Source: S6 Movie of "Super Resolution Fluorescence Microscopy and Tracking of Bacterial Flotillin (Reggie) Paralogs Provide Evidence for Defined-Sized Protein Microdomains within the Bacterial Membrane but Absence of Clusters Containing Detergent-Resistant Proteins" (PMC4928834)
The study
The authors use super-resolution microscopy, fast time-lapse imaging and particle tracking to examine the size, position and movement of flotillins (FloA and FloT) and other membrane proteins in living Bacillus subtilis.

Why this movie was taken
FloA and FtsH, a membrane protease, had both been reported in the detergent-resistant membrane fraction, so the two were filmed together. Live cells in late exponential growth, immobilised under an agarose pad, express FloA-CFP from the amy locus (an extra, xylose-inducible copy) and FtsH-YFP from its original locus. It is a single panel: fluorescence overlaid on a grey transmitted-light image of the cells. The movie caption gives no colours; in the matching still figure FtsH-YFP is green and FloA-CFP is red, so the same is likely here, and yellow would mean overlap within the resolution of light microscopy. Frames are 200 ms apart, 14 frames (about 2.6 s), played at 6 frames/s. There is no printed clock or scale bar.

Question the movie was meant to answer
How are the FloA and FtsH signals positioned relative to each other, and how does each behave over time?

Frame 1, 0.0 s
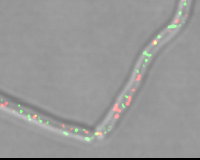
These rod-shaped *Bacillus subtilis* cells, joined in a bent chain, carry two membrane proteins whose arrangement is being tested. FloA, a flotillin, is anchored to the inner face of the membrane and forms oligomeric assemblies; in other work flotillins have been linked to membrane fluidity and to organising membrane proteins. FtsH is an ATP-driven protease that assembles as a hexamer, pulling damaged or regulatory proteins out of the membrane or cytoplasm and degrading them. Because both were found in detergent-resistant membrane, they might share a domain in living cells. If they do, their foci should coincide and move together; if they meet only by chance, overlaps should be few and brief.

At this moment, taking the label assignment from the still figure, both proteins are clustered rather than spread evenly, and most FloA and FtsH foci are separate, often side by side. Only a few overlap, including one pair at the sharp bend, probably a junction between cells. Some FtsH signal forms short bars across the cell, possibly at division septa, where FtsH is known to accumulate, though no septum is resolved here. FloA is patchy, with larger clusters in one stretch of the chain. Overlap within the resolution limit does not show binding, and one frame cannot reveal mobility.

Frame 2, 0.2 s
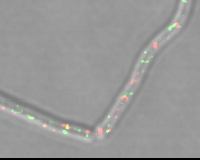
Both proteins rearrange within 200 ms. Some foci hold position while their neighbours change, and all signal stays within the cell outline, so the changes arise within the cells rather than from the chain drifting. The overlaps mostly fail to last: at the sharp bend FloA remains as a larger focus but the overlapping FtsH signal is gone, and a FloA focus farther up the chain, about where one overlapped FtsH before, now stands alone. New contacts appear at several sites in both arms, so the total overlap is about unchanged while its places turn over. This favours brief encounters over a stable shared domain, though two frames cannot settle it.

Mobility looks uneven. The large FloA clusters above the bend give way to smaller foci, while some FloA and FtsH foci, and one FtsH bar, stay nearly in place. The other FtsH bar is now separate spots, weakening its reading as a septal band. Diffusion in the membrane probably explains much of this, but foci cannot be matched confidently across this interval, and weak-signal fluctuation or movement out of focus could also contribute.

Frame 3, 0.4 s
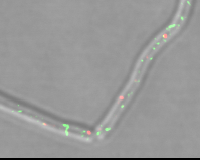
FloA loses most of its visible signal while FtsH keeps most of its own, so FtsH is the steadier protein over this interval. FloA's bright area falls by about three-quarters in 200 ms, leaving foci mainly near the end of the left arm and midway up the other arm; FtsH falls by only about a seventh. Bleaching or weak CFP probably contributes: in a companion movie, FloT-CFP signal also falls by more than half in its first 0.4 s. FloA diffusing out of focus or dispersing could add to this.

The two proteins keep parting company. Near the upper curve an elongated FtsH cluster stays while the FloA focus touching it is lost, and just above the sharp bend FtsH again persists without its FloA partner. The large FloA focus at the bend has faded to a trace, with FtsH beside it, so FloA was not held stably at that probable junction.

In the left arm, FtsH forms a hooked band across the cell where separate foci lay. Such bands may be transient alignments rather than septa. A new partial overlap appears near the upper curve, and one small overlap in the left arm may persist, so contact is not always momentary.

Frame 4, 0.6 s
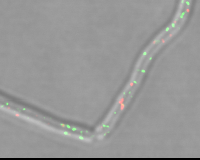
FtsH keeps some positions while its shapes change. Its hooked band in the left arm has resolved into separate foci, and its elongated cluster near the upper curve is now two spots, which strengthens the reading of those bands as transient alignments rather than septa. Yet the outer end of the hook remains a focus where FtsH has been seen in every frame so far, so part of the band was a slow or confined assembly.

FloA is visible at more sites again, with several small foci along the upper curve, so bleaching alone cannot explain the earlier drop. The recovery is partial, to under half of FloA's area at 0.2 s, so bleaching may still account for part of it; movement through the focal plane or fluctuating weak signal could supply the rest. Midway up the right arm, FloA persists and becomes a larger, two-lobed patch. In 200 ms this is too fast for new synthesis, so existing assemblies probably came together or into focus. The lower lobe lies where an FtsH focus sat, yet overlap is only a small spot.

The left-arm overlap that seemed to persist is gone, as is the FloA focus near the end of that arm. Most foci remain separate, sometimes adjacent, still favouring brief encounters over a shared stable domain.

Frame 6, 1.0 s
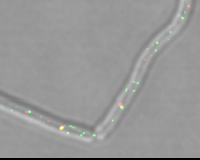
FloA and FtsH now show one encounter lasting several frames, but not with fixed geometry. Midway up the right arm, the two-lobed FloA patch becomes compact with a smaller focus beside it. An FtsH focus first overlaps the main FloA focus strongly, then sits at its edge 200 ms later, leaving only a narrow overlap. This FloA assembly is probably slower than most, with FtsH passing by, although a weak or short-lived interaction would look similar.

In the left arm, one FloA focus now coincides almost fully with FtsH, where the two overlapped partly at 0.6 s but were mostly apart in between. Repeated meetings in one neighbourhood could reflect chance or local confinement. Closer to the bend, FtsH gathers into a large cluster touching FloA, then appears as a short string of smaller foci, so its clusters also seem transient. FtsH foci are generally smaller now, through dispersal, defocus or bleaching. Most foci of both proteins remain separate.

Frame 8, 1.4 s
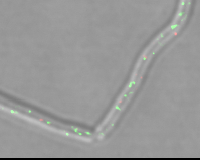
FloA and FtsH separate at both sites where they had met. The left-arm overlap is gone within 200 ms. In the right arm, FloA spreads into several clusters along one side of the cell while FtsH lies across from them. By 1.4 s only a faint FloA focus remains, close to its earlier site, with FtsH nearby but distinct. This supports a slower FloA assembly there with a passing FtsH neighbour, rather than a bound pair.

At the sharp bend, FtsH briefly forms an arc overlapping FloA at one end, but at 1.4 s the FloA and most of the arc have disappeared. FloA is now at its scarcest so far, with well under a third of its area at 1.2 s, and its only contact with FtsH is at the edges of foci. One such contact, at the lower curve of the right arm, is present in both frames, so not every encounter is equally brief.

FloA's dimming is too quick for turnover of the protein; dispersal, defocus or weak CFP signal is likelier. FtsH clusters have enlarged again, so bleaching alone cannot explain their earlier shrinkage. Several FtsH foci persist near the bend in the left arm, and one is back at the outer-edge site occupied from 0.0 to 1.0 s, possibly reflecting local confinement.

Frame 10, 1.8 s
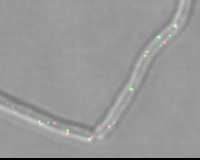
FloA gathers briefly at the sharp bend, then loses that arrangement within 200 ms. At 1.6 s about half of all visible FloA lies there, in a large cluster overlapping FtsH only along one edge; by 1.8 s smaller FloA foci lie on either side of the bend, one partly overlapping FtsH and the other beside it. Dispersal or defocus could explain this, but if the bend separates two cells, one cluster could not have supplied both sides. FloA's return there may mean transient trapping or local enrichment, but it was nearly or wholly absent from 0.6 to 1.0 s and at 1.4 s, so chance return is also possible.

The contact at the lower curve of the right arm is the main exception to brief encounters: FloA and FtsH have been neighbours from 1.2 to 1.8 s, while their overlap and relative positions change. Shared confinement or weak association could do this, as could repeated chance meetings.

Midway up the right arm, FtsH stays in one neighbourhood while its hooked cluster becomes a bar, then a compact focus. This suggests local confinement with internal rearrangement. Most FloA and FtsH foci remain adjacent or separate.

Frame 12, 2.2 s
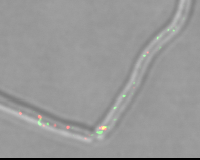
FloA and FtsH both build up just beyond the sharp bend, giving one of the largest overlaps so far, similar to those in the left arm at 0.2 and 1.0 s. Partial contacts there at 1.8 and 2.0 s become a broad FloA patch coinciding with FtsH at 2.2 s, but a second large FtsH cluster beside it carries little FloA. If this is a cell end, local crowding or trapping could bring them together without binding.

Elsewhere their arrangements mostly change independently. In the left arm, an FtsH cluster stays in one neighbourhood while changing shape, as FloA goes from slight overlap to edge contact, then lies at its ends. Nearer the bend, FloA keeps its position at 2.0 s after its touching FtsH neighbour is lost, and another FloA focus persists through all three frames, so some FloA assemblies are probably slow. At the lower curve of the right arm, the long-lived FloA and FtsH neighbours are now separated by a narrow gap.

In the right arm, several FloA foci enlarge, then mostly vanish by 2.2 s. The FtsH midway up holds for one frame, then only displaced, smaller foci remain, so any confinement was brief.

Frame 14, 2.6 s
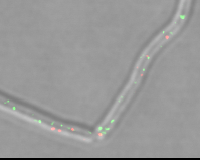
FloA and FtsH break up the large overlap beyond the bend within 200 ms, so it was an encounter rather than a stable joint assembly. At 2.4 s only small, mostly separate foci remain there. By 2.6 s both proteins have gathered again, but FloA forms a compact cluster with only a sliver of overlap, while several FtsH foci lie beside it. Repeated return without fixed pairing fits crowding or transient trapping at this probable cell end better than binding.

In the left arm, an FtsH cluster shrinks but holds its place for all three frames after the FloA at its end disappears by 2.4 s. FloA keeps about three foci nearer the bend, with FtsH mostly across from them at 2.6 s. Near the upper curve, a new FloA cluster touches FtsH at 2.4 s, then separates.

Over 2.6 s, both proteins form changing clusters and meet mainly briefly, with FtsH keeping its positions more often than FloA. Only about a tenth of FloA's bright area overlaps FtsH, slightly more than random placement along the chain would give, and much of that excess comes from the bend. This argues against one lasting shared domain, though weak interactions or non-simultaneous imaging of the labels cannot be excluded.

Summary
FloA, a membrane flotillin that forms oligomeric assemblies, and FtsH, a membrane protease, share the membrane of these *Bacillus subtilis* cells but mostly occupy separate, changing foci. Some foci hold position while others change, and all stay within the outline, so chain drift does not explain the rearrangements. FloA's bright area falls by about three-quarters between 0.2 and 0.4 s and never returns to its starting level, probably partly through CFP bleaching; FtsH declines more gradually. FloA and FtsH coincide almost fully in the left arm at 1.0 s and separate within 200 ms. Midway up the right arm they overlap or touch from 0.6 to 1.0 s, then lie apart by 1.4 s. A similarly large overlap beyond the bend at 2.2 s breaks up by 2.4 s; both return at 2.6 s, largely side by side. Membrane diffusion with occasional local confinement probably explains this, though defocus, weak signal and bleaching also affect which foci are visible.

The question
FloA and FtsH are mainly separate or adjacent. About 11% of FloA's bright area and 8% of FtsH's overlap, roughly 1.5 times what random placement along the chain gives; away from the bend there is no clear excess. Overlaps are usually brief: about a quarter have another overlap within about 3 pixels one frame later. One changing contact at the lower curve of the right arm lasts from 1.2 to 1.8 s, and the pair stay near each other to 2.2 s.

FtsH keeps its positions more often than FloA: about half of FtsH foci, but a third of FloA foci, have the same protein nearby after 200 ms, and about 40% against 13% after 400 ms. This is not a mobility ranking, since FtsH fills more of the cell and FloA's signal is weaker. In a companion movie with FloT, about 80% of FtsH foci recur after 200 ms, so noise or other differences may inflate FtsH turnover here. The movie answers the positional question fairly clearly, against a lasting shared domain, but the dynamics only partly. Weak interactions and delay between channels remain possible.

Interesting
1. FloA and FtsH repeatedly gather around the sharp bend (0.0, 1.6, 2.2 and 2.6 s), where the cell outline breaks. A probable cell end may trap or crowd membrane proteins, and much of the excess overlap comes from here. Confidence is low: about one in twelve stretches of the chain holds as much FloA or FtsH, and FloA is nearly absent at the bend in several frames. A membrane dye, an unrelated membrane protein as control, and focus density mapped along many cells would test this.

2. FtsH bands are transient but some sites recur. The bar at the lower curve breaks up by 0.2 s and the hooked band at 0.4 s by 0.6 s, so neither looks like a stable septal ring. Yet FtsH is seen at the outer edge of the left arm from 0.0 to 1.0 s and again at 1.4 s, and it returns to the upper curve. Confidence in confinement is moderate to low, because FtsH foci are dense enough for chance return. Faster imaging with a septum marker, and fixed cells as a noise control, would help.

3. FloA mobility may be mixed: some foci persist near the bend in the left arm from 1.8 to 2.6 s while others vanish between frames. Slow foci could be larger or confined assemblies. Confidence is low; single-particle tracking of native-level FloA, with focus brightness measured, could test it.

